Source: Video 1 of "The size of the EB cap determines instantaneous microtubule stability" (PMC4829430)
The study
The authors grow single microtubules from purified proteins in a microfluidic channel, exchange the solution rapidly, and track microtubule ends by TIRF microscopy to study the protective cap thought to stabilise growing ends. Other experiments add a fluorescent EB protein (Mal3-GFP); this movie corresponds to the figure without it.

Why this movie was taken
It is the basic example of the washout assay. There are no cells. Short stabilised (GMPCPP) seeds, labelled with Alexa568 and biotin, are fixed to the glass, and microtubules grow from them in 20 µM porcine tubulin (12.5% Alexa568-labelled) with GTP at 30°C. The flow is then switched to the same buffer without tubulin. Single greyscale panel, one channel: bright lines are labelled microtubules and seeds; free labelled tubulin in solution adds to the background. Microtubules lie roughly along the flow, the horizontal axis. The printed clock is in seconds, with 0 set at washout, running from -24.25 to 26.25; imaged at 4 Hz. Scale bar 3 µm.

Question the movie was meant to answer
How does the length of individual microtubules change over time before and after free tubulin is removed, and when does any change begin relative to washout?

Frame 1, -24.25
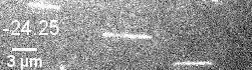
Each filament here is a microtubule, a hollow tube of αβ-tubulin dimers, extending from a GMPCPP seed fixed to the glass. GMPCPP hydrolyses very slowly, so the seed should stay intact and serve as a stable template. Beyond it, GTP-tubulin adds to the ends, faster at the plus end than at the minus end, and hydrolyses its GTP after incorporation. The older lattice therefore becomes GDP-tubulin, which is prone to fall apart, while recently added subunits are thought to form a protective cap that growth keeps renewing.

Washout will stop that renewal. With no tubulin arriving, the cap can only decay by hydrolysis or subunit loss, so the delay before a microtubule collapses reports how long its cap lasts, and the shrinkage that follows reports how unstable the lattice beneath it is.

At 24 s before washout, the microtubules are still bathed in 20 µM tubulin, and labelled free dimers probably supply much of the grainy haze around them. Three microtubules lie wholly in view: the central one is already about 5.8 µm long including its seed, the downstream one about 4.7 µm and the upstream one nearly 4 µm; a few others only touch the field edge. They are presumably elongating, but one frame cannot show growth, and neither polarity nor the seed boundary is clear yet.

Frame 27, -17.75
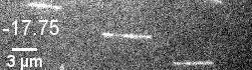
The microtubules are slowly gaining length while free tubulin is still present, and none collapses in these 6.5 s. The upstream and downstream microtubules each advance by about 0.15–0.2 µm at their downstream ends while their other ends stay put, roughly 20–30 nm/s. The central one gains only about 0.1 µm at its downstream tip, close to the resolution limit. These rates are plausible for net plus-end growth in 20 µM tubulin, and the differences may simply reflect chance in dimer arrival and loss.

Because those ends are growing, GTP-tubulin is probably arriving fast enough to replace the cap as hydrolysis erodes it, which would keep the GDP lattice behind from unravelling. The haze has dimmed since the first frame, but mostly within the first second and with washout still almost 18 s away, so this probably reflects illumination, bleaching or focus rather than tubulin depletion.

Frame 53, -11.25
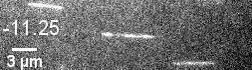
All three microtubules are elongating at their downstream ends, at different speeds. The upstream one adds about 0.23 µm in this interval, the central one about 0.2 µm and the downstream one only about 0.1 µm, while their upstream ends hardly move. The fastest therefore averages about 35 nm/s, or roughly 60 dimers net per second across 13 protofilaments, each adding 8 nm per dimer. The faster downstream ends are probably the plus ends.

The central microtubule has sped up and the downstream one has slowed compared with the previous interval. Such variation between filaments sharing the same tubulin is expected, because net growth is a small difference between large, random rates of dimer arrival and loss.

None of the three shrinks visibly, so their ends probably remain capped. Because growth is uneven, cap size may also differ between filaments, which could spread their collapse times after washout.

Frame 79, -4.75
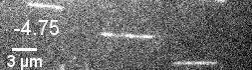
The downstream microtubule is now growing most clearly. Its downstream end advances about 0.3 µm over 6.5 s while its upstream end stays fixed. At roughly 40–60 nm/s, it is adding about 65–100 dimers net per second, so this faster end is probably its plus end and the small gain in the last interval was a slow phase.

The central microtubule gains a little more, about 0.12–0.15 µm at its downstream tip, around 20 nm/s. The upstream one, fastest in the last interval, makes no net gain; its tip has paused without shortening beyond the measurement error. The three filaments have thus swapped their order of growth speed while sharing one tubulin pool.

No end undergoes sustained shrinkage, which suggests the caps still hold with washout less than 5 s away. If cap size follows recent growth, the downstream microtubule may carry the longest cap, but without an EB marker the cap itself cannot be seen here.

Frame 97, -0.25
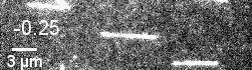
All three microtubules are still elongating until the exchange reaches them. Each downstream end gains about 0.1–0.2 µm up to -0.50 s, at roughly 45–55 nm/s, and the upstream one has left its pause. None shrinks, so their ends are presumably still capped.

In the last quarter-second the filaments stand out far more strongly against their background. Labelled lattice cannot form that fast along whole microtubules, so labelled free dimers are probably being flushed from the channel, with the image contrast rescaled as the haze drops. This would mean exchange is already under way just before the nominal zero.

The upstream microtubule appears to jump about 0.7 µm in that same quarter-second, far too fast for growth. A neighbouring filament that was not visible there before has come into view across its tip. It was probably pushed toward the glass, into the thin illuminated layer, as the flow switched.

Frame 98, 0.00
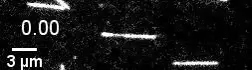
The microtubules have just lost their tubulin supply, yet they remain standing. Between -0.25 and 0.00 s the haze from labelled free dimers falls away almost completely, so GTP-tubulin addition must be nearly stopped. The downstream microtubule keeps its full length. The central one looks about 0.2 µm shorter at its downstream tip, but its upstream end and width also tighten as the background clears, so this is probably contrast rather than subunit loss.

Persistence at this moment is what a leftover cap would give: GTP-rich subunits still at the end, no longer replenished, now only hydrolysing or dissociating. A quarter of a second is too short to tell a protective delay from shrinkage that has barely begun.

The clearer view shows two filaments meeting in a V at the upstream microtubule, supporting a neighbour, not growth, as the source of its jump. The central microtubule has a dimmer stretch beginning about 1.3 µm from its upstream end, flanked by brighter lattice on both sides. One possibility is that this is a less heavily labelled seed with extensions grown from both its ends.

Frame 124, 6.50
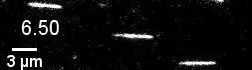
The microtubules are now disassembling, but each end fails at its own time. The central microtubule goes first at its upstream, probably minus, end. Recession is clear by 0.75 s, runs at about 0.8 µm/s and has removed about 1.4 µm by 2.0–2.25 s. It then stops at the edge of the dimmer stretch, which makes that stretch a good candidate for the GMPCPP seed. The downstream microtubule's upstream end holds until about 4.5 s, then recedes about 0.7 µm by 6.5 s. The upstream microtubule's upstream end stays put, perhaps because its seed lies there.

The downstream, probably plus, ends last longer. They stay nearly in place for about 5 s, with only the central tip creeping back by about 0.1 µm, then all three recede and have lost roughly 0.3–0.4 µm by 6.5 s. Shrinkage only becomes fast around 6 s. In this kind of assay, slow shortening is reported before rapid collapse, and the delay is related to cap size [PMC4829414]. It fits a leftover cap that keeps hydrolysing or losing subunits until the GDP lattice is exposed, though the cap itself is unseen.

The neighbour forming the V keeps its length to 0.75 s and is gone entirely by 1.00 s. Losing the visible micrometre or more in a quarter-second is too fast for depolymerisation here, so it probably detached or swung out of the illuminated layer. Washout therefore removes protection without triggering simultaneous collapse.

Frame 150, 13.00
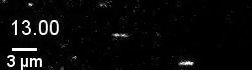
The microtubules are now in rapid catastrophe-like disassembly at their downstream, probably plus, ends. With the caps apparently spent, GDP-tubulin is probably peeling away as curling protofilaments, and there are no free dimers left to rescue them.

By 13.00 s, the upstream microtubule has lost about 3.5 µm, the central one about 3.3 µm and the downstream one 2.7 µm, so they average roughly 0.4–0.6 µm/s while shrinking. That is more than ten times faster than the growth seen earlier, or some 650–1,000 dimers per second. None shortens at a constant speed. The upstream one runs at about 1 µm/s until 7.50 s, then at 0.4–0.5 µm/s. The central one surges past 1 µm/s between 7.50 and 8.75 s, then slows to 0.4 µm/s and stops near 12 s. The downstream one nearly stalls between 8 and 9 s, at about 0.15 µm/s, before resuming.

The central microtubule leaves a dim stub about 1.7 µm long. That stub is probably the GMPCPP seed, since its upstream boundary has held since 2.25 s and it occupies the stretch that was already dimmer. The upstream ends of the other two stay fixed as well. The upstream microtubule is down to a spot of about 0.5 µm, while the downstream one is still receding, so its seed boundary remains uncertain.

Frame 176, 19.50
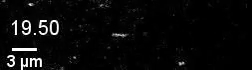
The downstream microtubule finishes depolymerising, leaving what is probably its bare GMPCPP seed. Its downstream end recedes about 0.4 µm by 14.00 s and about 1.1 µm by 16.00 s, averaging 0.35–0.4 µm/s, slightly slower than before. It then stops, and a dim stub roughly 0.6–0.7 µm long holds its place to 19.50 s.

An abrupt, lasting stop without free tubulin cannot be rescue by new dimers. More likely, protofilament peeling has run through the GDP lattice and met seed tubulin whose slowly hydrolysed nucleotide keeps its lateral contacts strong. The central stub supports this: it stays near 1.7 µm for all 6.5 s under the same flow. The upstream microtubule also does not recede further; its remnant of about 0.5 µm sits where its fixed upstream end has always been. The differing lengths probably reflect seed-to-seed variation.

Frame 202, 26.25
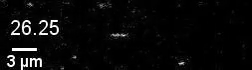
The microtubules have reached an end state: the dynamic lattice is gone and only stable remnants persist. The central stub stays near 1.7 µm, its ends varying no more than frame-to-frame flicker, and the downstream and upstream remnants also hold their places, with no regrowth from any of them.

The central stub has now lasted about 14 s since shrinkage stopped. At the earlier 0.4–0.5 µm/s, GDP lattice of that length would have vanished in about 4 s, which strengthens its identification as a GMPCPP seed. The two smaller remnants are little more than spots, so their identity is less certain. The lack of regrowth fits: seeds can template growth, but washout has left no detectable supply of dimers.

Overall, slow, uneven growth before washout gave way to a delay of about 5–6 s at the probable plus ends, then rapid shrinkage. This fits a short-lived protective cap, although the movie shows only the delay, not the cap's chemistry.

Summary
Purified αβ-tubulin adds GTP-dimers to microtubule ends and hydrolyses the nucleotide afterwards. Growth is therefore thought to maintain a protective cap over an unstable GDP lattice. From -24 to 0 s, with 20 µM tubulin present, the microtubules lengthened slowly and unevenly: the central one from about 5.8 to 6.5 µm, the downstream one from about 4.7 to 5.5 µm and the upstream one from about 3.9 to 4.5 µm, mainly at their probable plus ends. Around 0 s the labelled-dimer background collapsed as tubulin was washed away, yet the filaments stood. The central microtubule's probable minus end failed within 1 s, losing 1.4 µm by 2.25 s. The probable plus ends held nearly still for about 5 s, then shortened at roughly 0.4–0.6 µm/s on average. The central microtubule stopped near 12 s, the upstream one near 13 s and the downstream one near 16 s. A stub of about 1.7 µm, probably the GMPCPP seed, and smaller remnants persisted to 26.25 s without regrowth.

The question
Before washout, microtubules gain length slowly, with pauses: about 20–30 nm/s averaged over 24 s (-24.25 and 0.00). After tubulin removal, the probable plus ends do not collapse at once. They persist for about 5–6 s, lose only 0.3–0.4 µm by 6.50, then shrink more than ten times faster than they grew (6.50 to 13.00), down to probable seeds by about 16 s (26.25). Minus ends can fail earlier. The movie answers clearly that a delay precedes rapid shrinkage. It answers only partly for exact timing: three microtubules can be followed, exchange seems to begin about a quarter-second before zero, and slow shortening during the delay is near the resolution limit. The cap itself is inferred.

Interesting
1. The two ends lose protection separately. The central minus end failed within 1 s, the downstream microtubule's at about 4.5 s, and the plus ends at about 5–6 s. End-specific cap size may matter more than polarity: in the paper's companion movie with Mal3-GFP, both ends carry signal, and on each of the two filaments that can be followed the end with less Mal3 fails first, once the upstream and once the downstream end. I am fairly sure of the timing, less of polarity. Test: polarity-marked seeds and many washouts with an EB marker.

2. Shrinkage speed varies within one filament. The upstream and central microtubules each surged to about 1 µm/s (6.50–7.50 and 7.50–8.75 s), then slowed to about 0.4 µm/s, and the downstream one nearly stalled between 8 and 9 s. Lattice defects, protofilament-number changes or surface contacts could modulate peeling, but a dim tip could mimic a surge. I am fairly sure that the speed varies, not of the cause. Test: faster imaging, label-free microscopy and varied surface attachment.

3. The central microtubule had a dimmer stretch before washout (-24.25, -11.25), about half as bright as the flanking lattice, that matches the surviving stub, and the downstream microtubule shows a similar dip where its remnant stays. This supports the stubs being seeds, with GDP lattice lost from both sides; the seed may carry less label or be more bleached. I am confident of the position, not the cause. Test: label seeds and new lattice with different dyes.

